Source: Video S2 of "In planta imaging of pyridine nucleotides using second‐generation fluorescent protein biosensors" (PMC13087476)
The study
The authors make Arabidopsis thaliana lines (Col-0 background) carrying ratiometric biosensors for NADPH or the NADH/NAD+ ratio, fused to mCherry as a pH-insensitive reference, and image them in several tissues and with several instruments.

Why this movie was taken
It tests the NADPH sensor mCherry-iNAP1, targeted to plastids by a transketolase transit peptide (TKTP) and driven by the LAT52 promoter, in a pollen tube cultured for about 4 h on germination medium. No drug is added. Spinning disk microscopy, 60x oil objective, one image every 2 s for 5 min; printed clock 00:00 to 05:00 (min:s). Three stacked panels of the same field: top, red, 405 nm excitation (emission 520 nm), the iNAP1 signal; middle, green, 561 nm excitation (emission 610 nm), mCherry; bottom, 405/561 ratio in pseudocolour (scale 0 to 1.12; black/blue low, red/white high), higher meaning more NADPH. Red and green are display colours. The sensor name comes from the caption; it is not printed in the frames. Scale bar 10 µm.

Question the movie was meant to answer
How are the labelled plastids distributed in the pollen tube, do they move, and how does the ratio signal behave over time?

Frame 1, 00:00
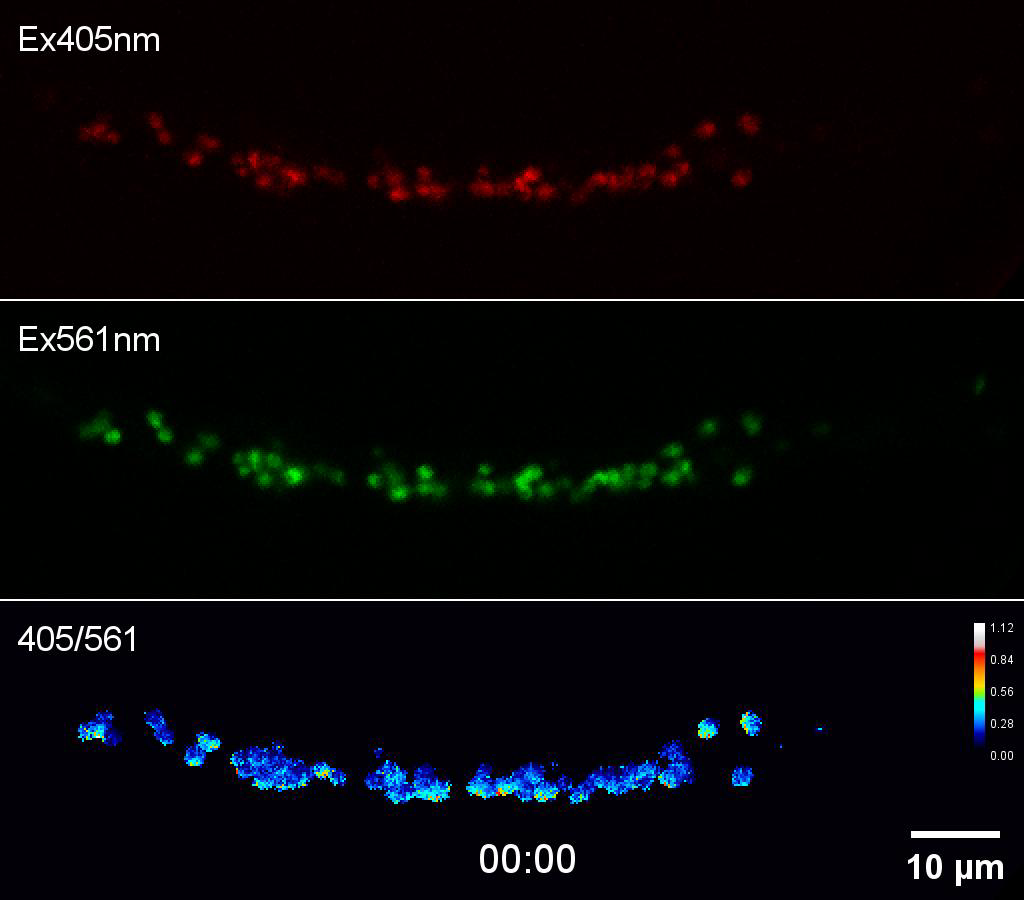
The pollen tube is a single tip-growing cell, and its plastids are non-green, so they cannot make NADPH from light. In growing Arabidopsis pollen tubes, plastid NADP-malic enzyme (NADP-ME4) is the main source, with the oxidative pentose phosphate pathway as a second one, and fatty acid synthesis is a major use [PMC9763403]. In pollen tubes generally, myosin motors carry organelles along actin cables toward the tip near the cortex and back through the centre, and most larger organelles turn back before the apex [PMC6321563]. With no drug added, the recording probes this resting traffic and whether plastid NADPH holds steady during it.

Dozens of plastids, appearing about 1–2 µm wide, now occupy a gently curved file some 75 µm long. They crowd into clusters separated by short gaps, with a few lone plastids at either end. iNAP1 and mCherry mark the same discrete bodies with little signal between them, as expected of a plastid-targeted sensor. The tube wall is unlabelled and no tip can be identified, so growth direction is unknown.

Most plastids read roughly 0.15–0.4, with a median near 0.24, suggesting a broadly similar, low-to-middle sensor ratio. The higher pixels lie mainly along cluster edges, where weak signal or slight displacement between exposures could produce them, so I would not call these NADPH-rich plastids. Movement cannot be judged yet.

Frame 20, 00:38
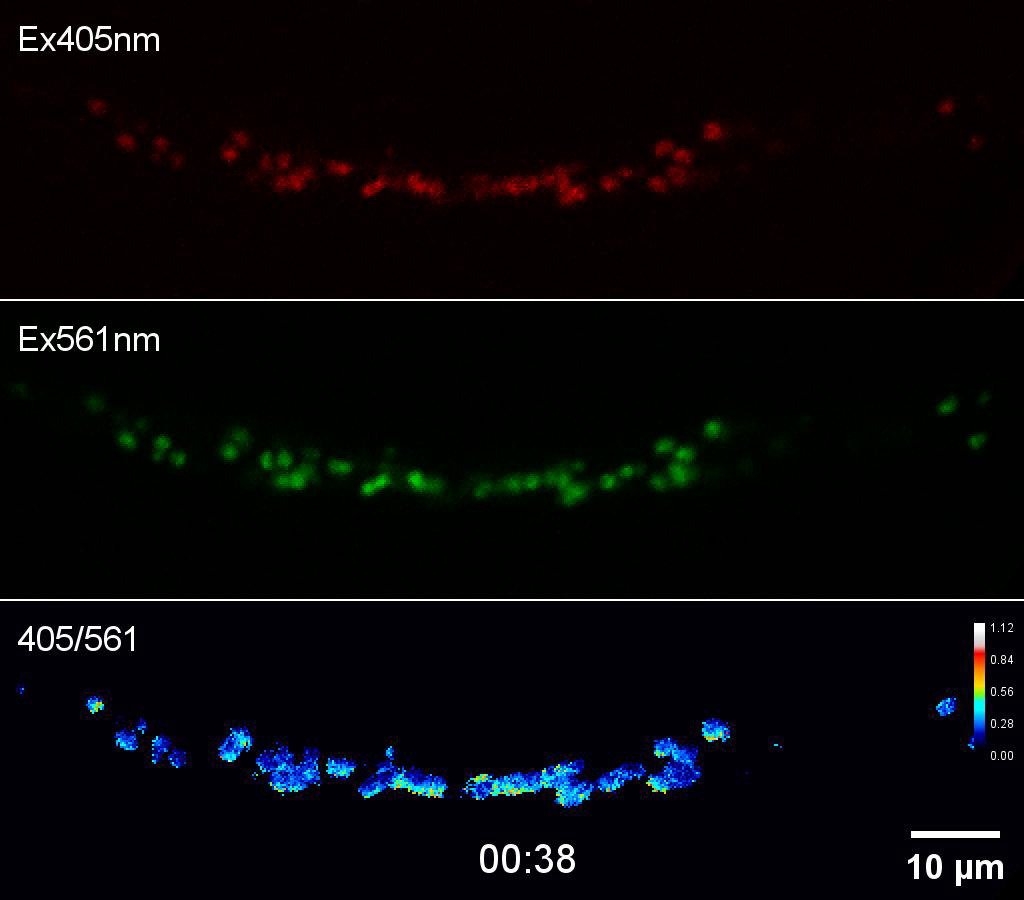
The pollen tube is actively rearranging its plastids, which answers the movement question: they travel individually and in both directions, so this is not drift of the whole tube. At one end of the file, a plastid runs about 8 µm outward in 18 s (0.5 µm/s) past a small group that creeps about 7 µm inward over the whole interval (0.2 µm/s). At the other end, a dim plastid runs about 11 µm inward from 00:10 to 00:26 (0.7 µm/s), while another moves outward and fades, probably leaving the focal plane. Farther out, two more plastids end up moving oppositely at only about 0.1 µm/s.

Within the file, one cluster splits and some of its plastids join the neighbouring group, so the clusters look like temporary crowding. An unusually mCherry-bright body moves about 4–5 µm outward, flares at 00:12 with a low ratio near 0.18, then fades at the file's end. Myosin pulling intermittently along oppositely oriented actin cables would explain such mixed speeds, though neither is labelled. Lipid droplets in Arabidopsis pollen tubes average 0.22 µm/s and slow when actin or myosin is inhibited [PMC10346980], so these rates are ordinary.

Most plastids still read about 0.15–0.4, with no sustained shift. High pixels persist along cluster edges despite the reshuffling, which favours an imaging cause over NADPH-rich plastids.

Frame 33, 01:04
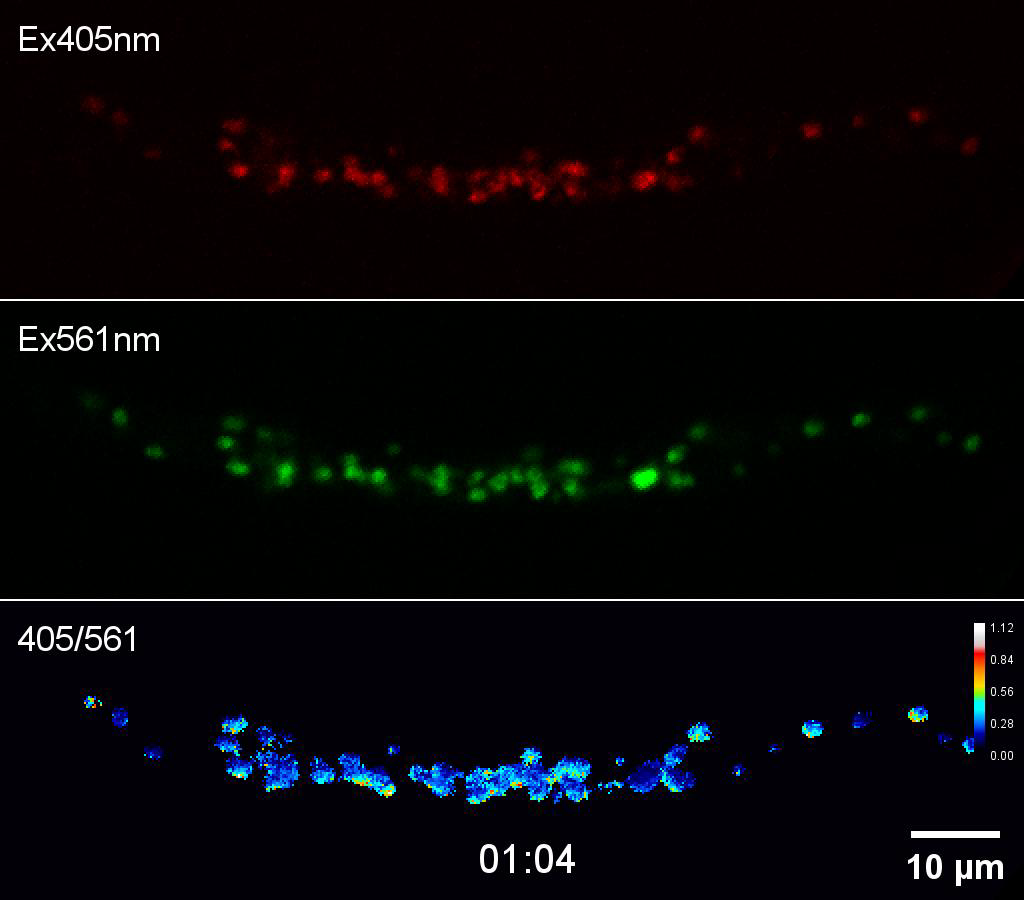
The pollen tube keeps its plastids in two-way traffic, and a large mCherry-bright body now joins it. The body brightens almost in place at the file's outer end from about 00:54, as if rising into focus, then sets off inward and covers about 3 µm by 01:04. It is probably the body that flared at 00:12 while moving the other way; if so, it has reversed.

At one end, the small trailing group travels about 5 µm inward and joins the file, near 0.2 µm/s, while a lone plastid behind it runs about 15 µm inward at 0.6 µm/s. At the other, one plastid runs about 12 µm back toward the file in 14 s, the last 5 µm in 4 s (over 1 µm/s), then stops, while another moves out to meet it. This run-and-stall pattern fits intermittent myosin pulling.

I would now soften my "broadly similar" reading: neighbouring plastids differ, and several keep their ratio as they move. The fast plastid stays low, while the one approaching it stays higher, and the mCherry-bright body reads only about 0.17–0.2. These may be real NADPH differences, but unequal focus between channels, overlapping plastids or uneven sensor maturation could also explain them. The population as a whole shows no sustained shift.

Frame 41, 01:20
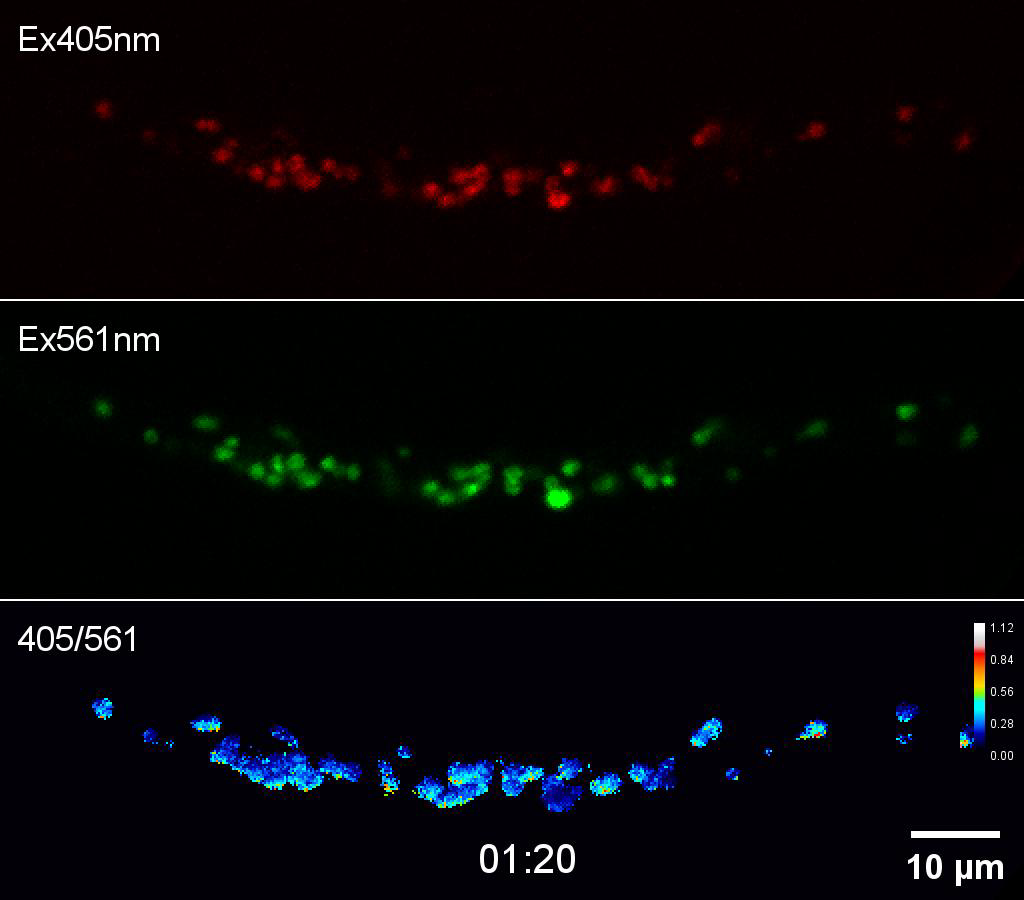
The pollen tube now hauls its brightest mCherry body about 10 µm along the file in 16 s, slowing from roughly 0.9 to 0.5 µm/s without stopping. It catches up with the slower central plastids, whose group gathers and then breaks apart. The neighbouring cluster shifts a few µm the same way, while lone plastids at that end move inward and one joins the file. Traffic is therefore still two-way, probably with myosin load or cable engagement differing between plastids.

The bright body keeps a low ratio throughout, so this belongs to the body rather than to its position. It could be NADPH-poor, but excess mCherry relative to functional iNAP1, as in aggregated or partly degraded sensor, is equally plausible.

By contrast, the outermost plastid's high ratio falls to about 0.3 as its mCherry signal sharpens, favouring unequal focus there. At the opposite end, two plastids meet and their identities become uncertain. The population ratio stays steady.

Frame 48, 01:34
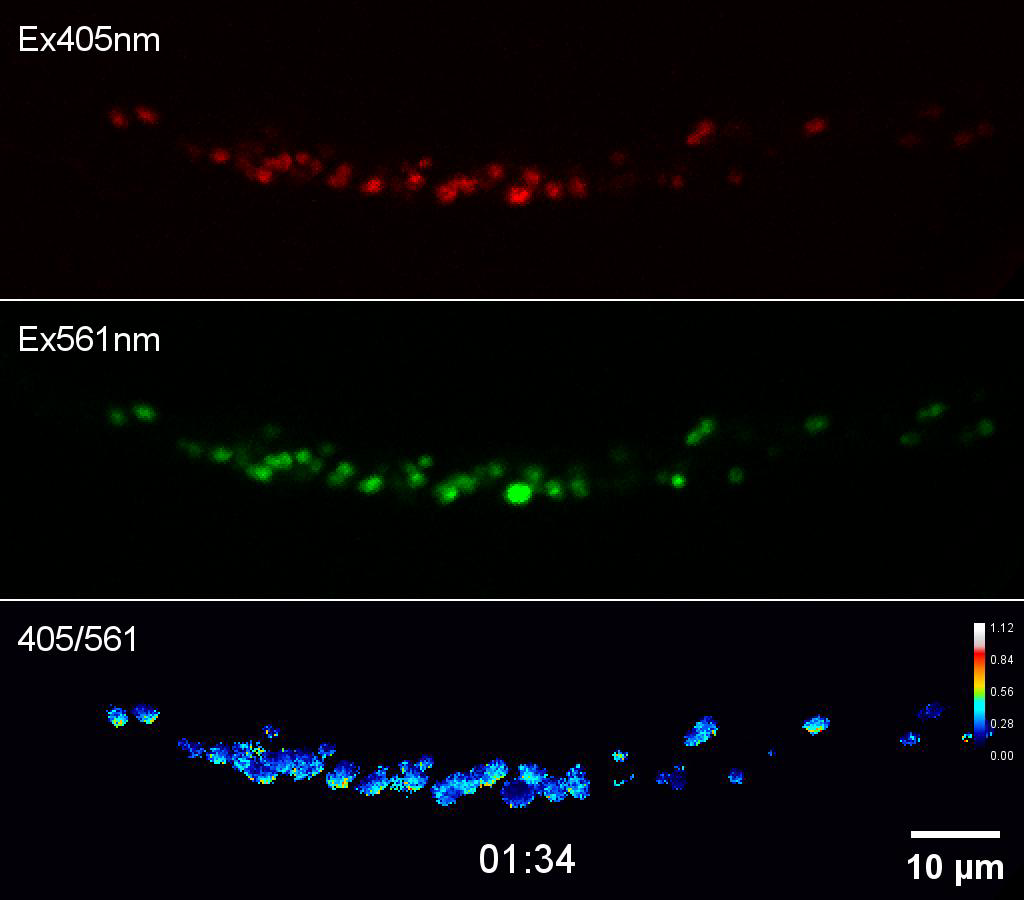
The pollen tube is now carrying most mid-file plastids toward the same end, but at different speeds. The mCherry-bright body slows to about 0.3 µm/s, covering roughly 4.5 µm. Leading plastids of the central group pull ahead over the last 6 s at about 0.75 µm/s and close the gap to the large cluster, while plastids behind the bright body follow and open a new gap. A shared actin bundle or cytoplasmic stream could carry them all, with uneven motor attachment or tethering setting individual speeds.

Traffic remains two-way: at the file's leading end, one plastid runs about 7 µm outward while a dimmer one appears to pass it going inward. On the other side of the new gap, a few plastids barely move, so the whole tube is not drifting.

One of those left behind is small, bright in mCherry and low in ratio, near 0.15, because its iNAP1 signal is weak. The large body differs: its iNAP1 signal is the strongest in the tube, but its mCherry is stronger still, so it also reads about 0.15 against about 0.27 in other plastids. Excess mCherry over functional sensor fits both, but low NADPH cannot be excluded. The population ratio shows no sustained shift.

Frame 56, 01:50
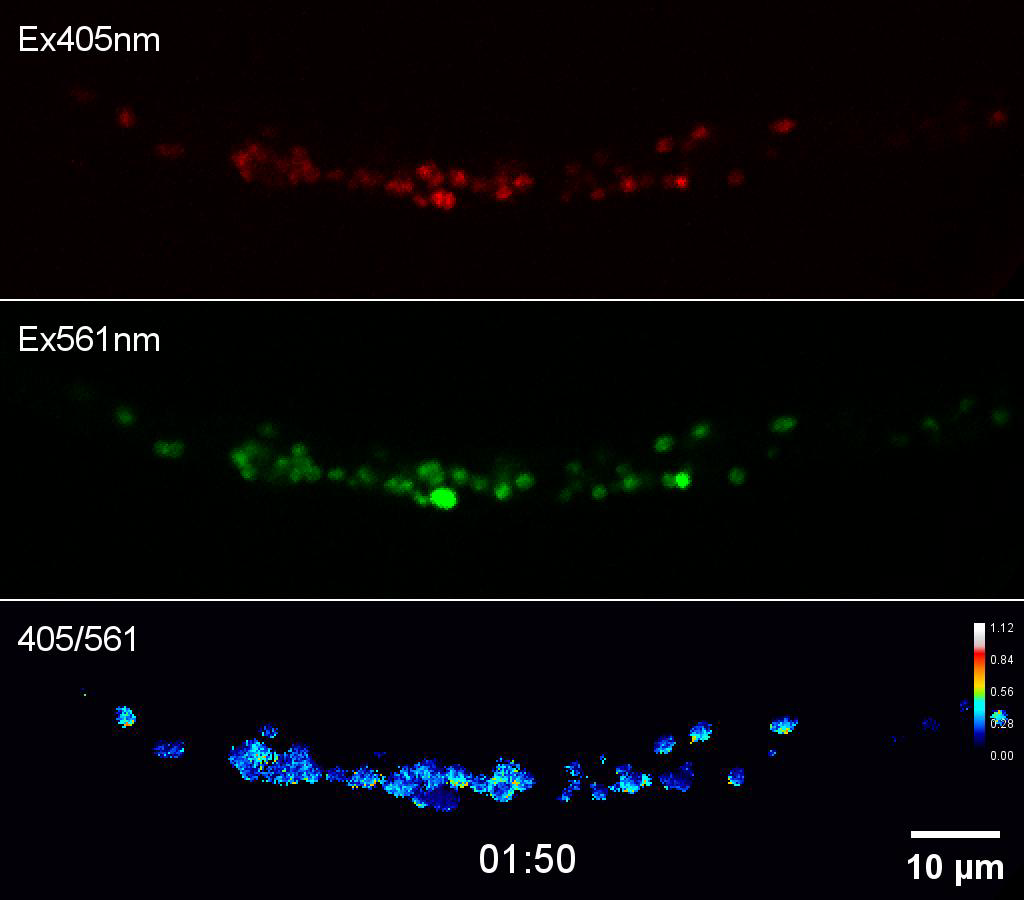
The pollen tube keeps its central plastid stream moving the same way, and the mCherry-bright body picks up again after its slowdown. It covers about 8.5 µm at a fairly steady 0.5 µm/s and draws level with slower plastids ahead, while those behind follow. Such unequal speeds along one route fit plastids engaging separately with actin or flow better than a single mass being carried.

Plastids now occupy much of the former gap, some probably entering focus. Farther back, a touching pair separates as one moves about 3 µm toward the file and its partner barely shifts, and the next plastid out travels nearly 4 µm the same way. At the opposite end, two plastids meet, then one continues outward and fades, so opposing traffic persists.

The small mCherry-bright body stays in place and brightens in both signals, yet its ratio remains low. Changing focus is therefore unlikely to explain that value, though sensor imbalance or low NADPH still could. The population ratio holds steady despite the rearrangement.

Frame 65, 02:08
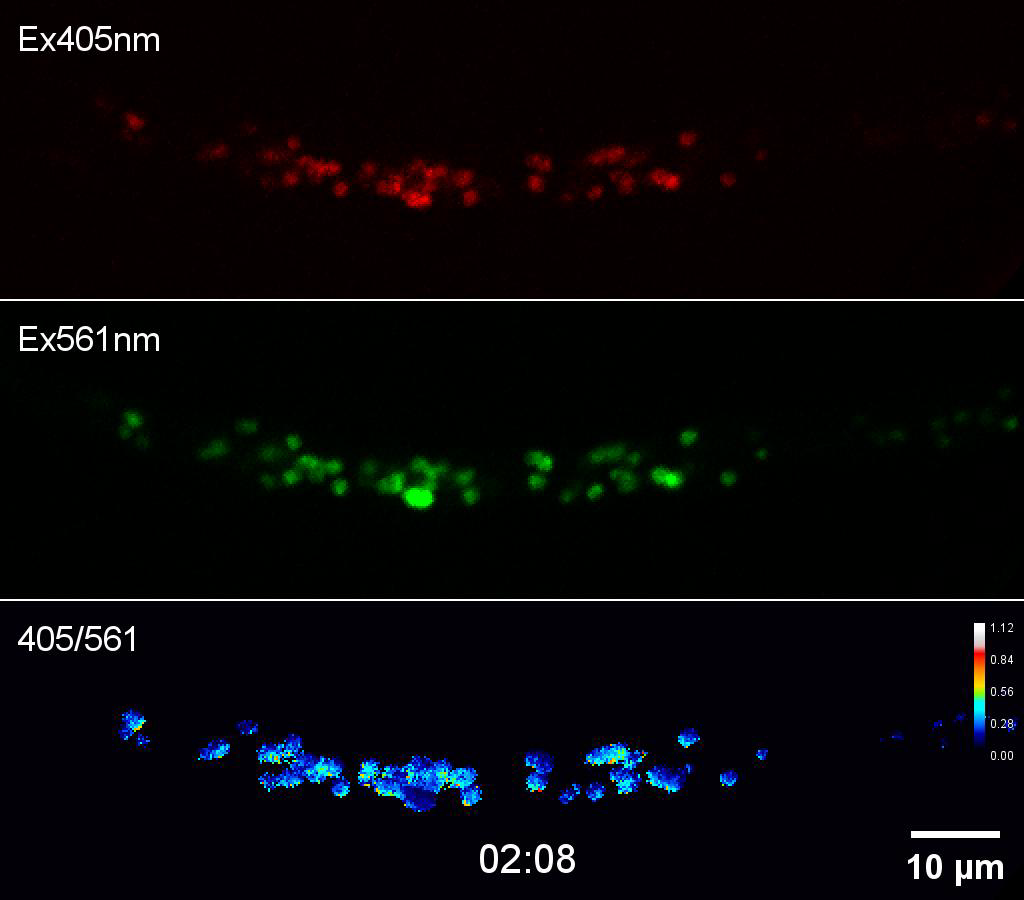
The pollen tube's central stream is losing momentum and breaking up. The large mCherry-bright body creeps only about 3 µm (0.16 µm/s), and a gap of several µm opens behind its group. One plastid leaves that group the opposite way, running about 10 µm from 01:54 at roughly 0.7 µm/s to pair with one that has hardly moved. Ahead, the large cluster loosens: a few plastids spread outward while its inner edge advances slightly. A single stream cannot explain these motions, which better fit plastids switching independently between actin cables or tethers.

Behind the gap, the outermost plastid runs about 7 µm inward in 10 s, dims and is lost near 02:00. Those ahead of it on the same side move inward more slowly and gather beside nearly stationary neighbours, suggesting separate lanes.

The runner's high pixels appear as it dims, again favouring focus. The plastid that reversed falls to about 0.13–0.2 without extreme mCherry, so low ratio is not confined to the brightest bodies. The small bright body does not keep its low value: overlapping a neighbour, it rises from about 0.18 to 0.25, close to the population. The population shows no sustained shift.

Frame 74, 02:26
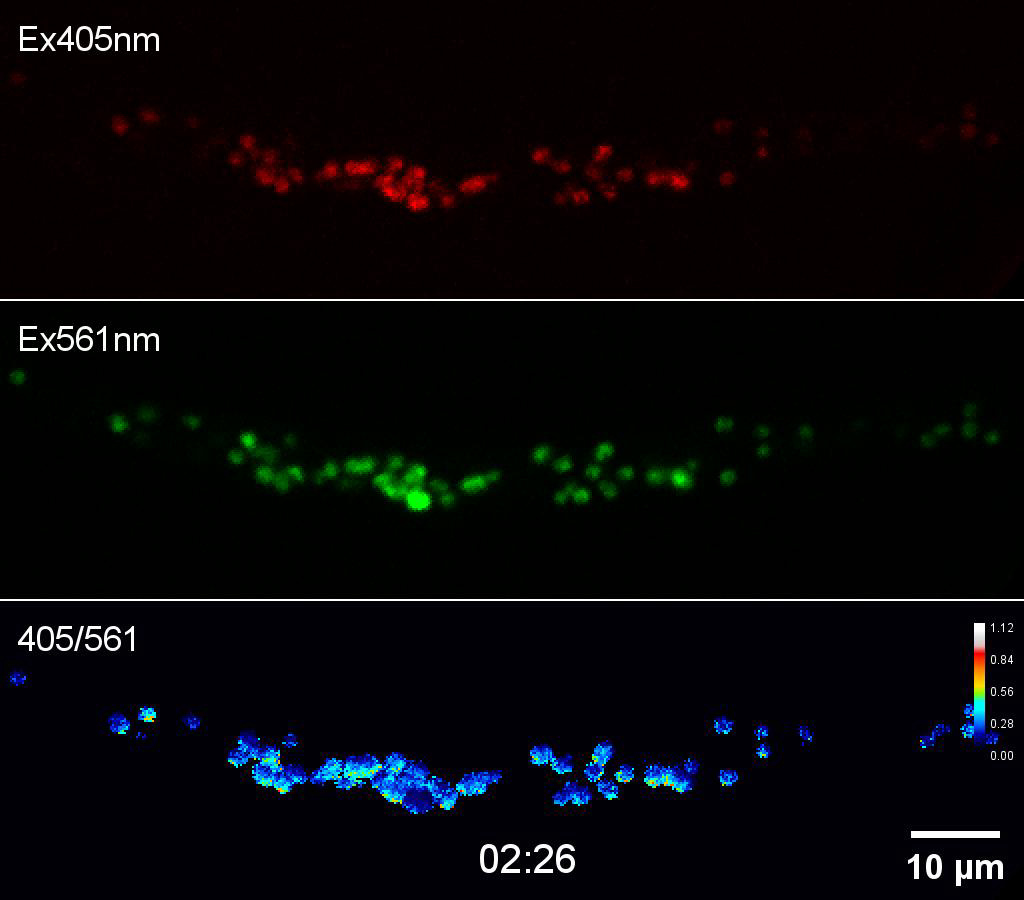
The pollen tube has parked its large mCherry-bright body while traffic continues around it: the body shifts less than about 0.5 µm in 18 s, as if tethered or detached from its cable, so no tube-wide flow is sweeping everything along. From the neighbouring group, a plastid crosses the gap toward this body at about 0.4 µm/s and joins its trailing side, while others behind it spread out and advance to the gap's edge. On the far side of the parked body, the clusters briefly merge and then separate at a new place, again showing temporary crowding.

At opposite ends, one plastid runs outward about 9 µm in 14 s, slowing from 0.9 to 0.4 µm/s, and another moves outward about 4 µm past nearly stationary neighbours.

The parked body keeps its low ratio, so displacement between exposures cannot explain it; sensor imbalance or low NADPH still could. The long-distance runner also stays low. High pixels flare in the merged region around 02:20, then subside, probably from overlap or motion. The population ratio holds steady.

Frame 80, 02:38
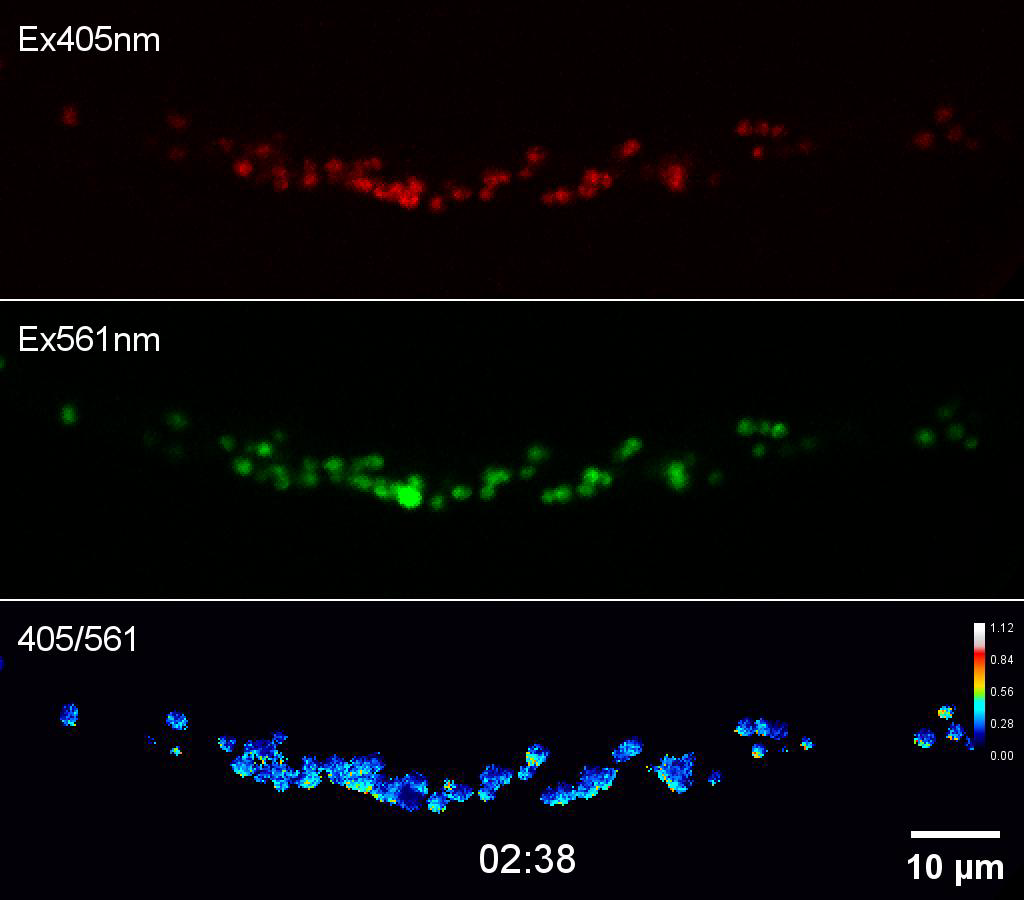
The pollen tube closes the mid-file gap by sending plastids back the other way. From the group trailing the large mCherry-bright body, a lead plastid moves about 3 µm in 12 s to reach a nearly stationary plastid at the gap's far edge, while the rest string out. The bright body itself creeps only about 1 µm the opposite way, so its stall does not block its neighbours.

Just beyond the gap, plastids on one side of the tube move outward about 3 µm while those on the other side move inward about 2 µm. That strengthens the separate-lanes idea, probably oppositely oriented actin bundles.

Farther out, one plastid moves outward and another inward until they flank a stationary third. At the opposite end, two plastids converge, another runs outward about 5–6 µm, and the outermost leaves the field.

The bright body stays low and the outward runner keeps a low-to-middle ratio, while the population shows no sustained shift, so this reshuffling brings no detectable NADPH change.

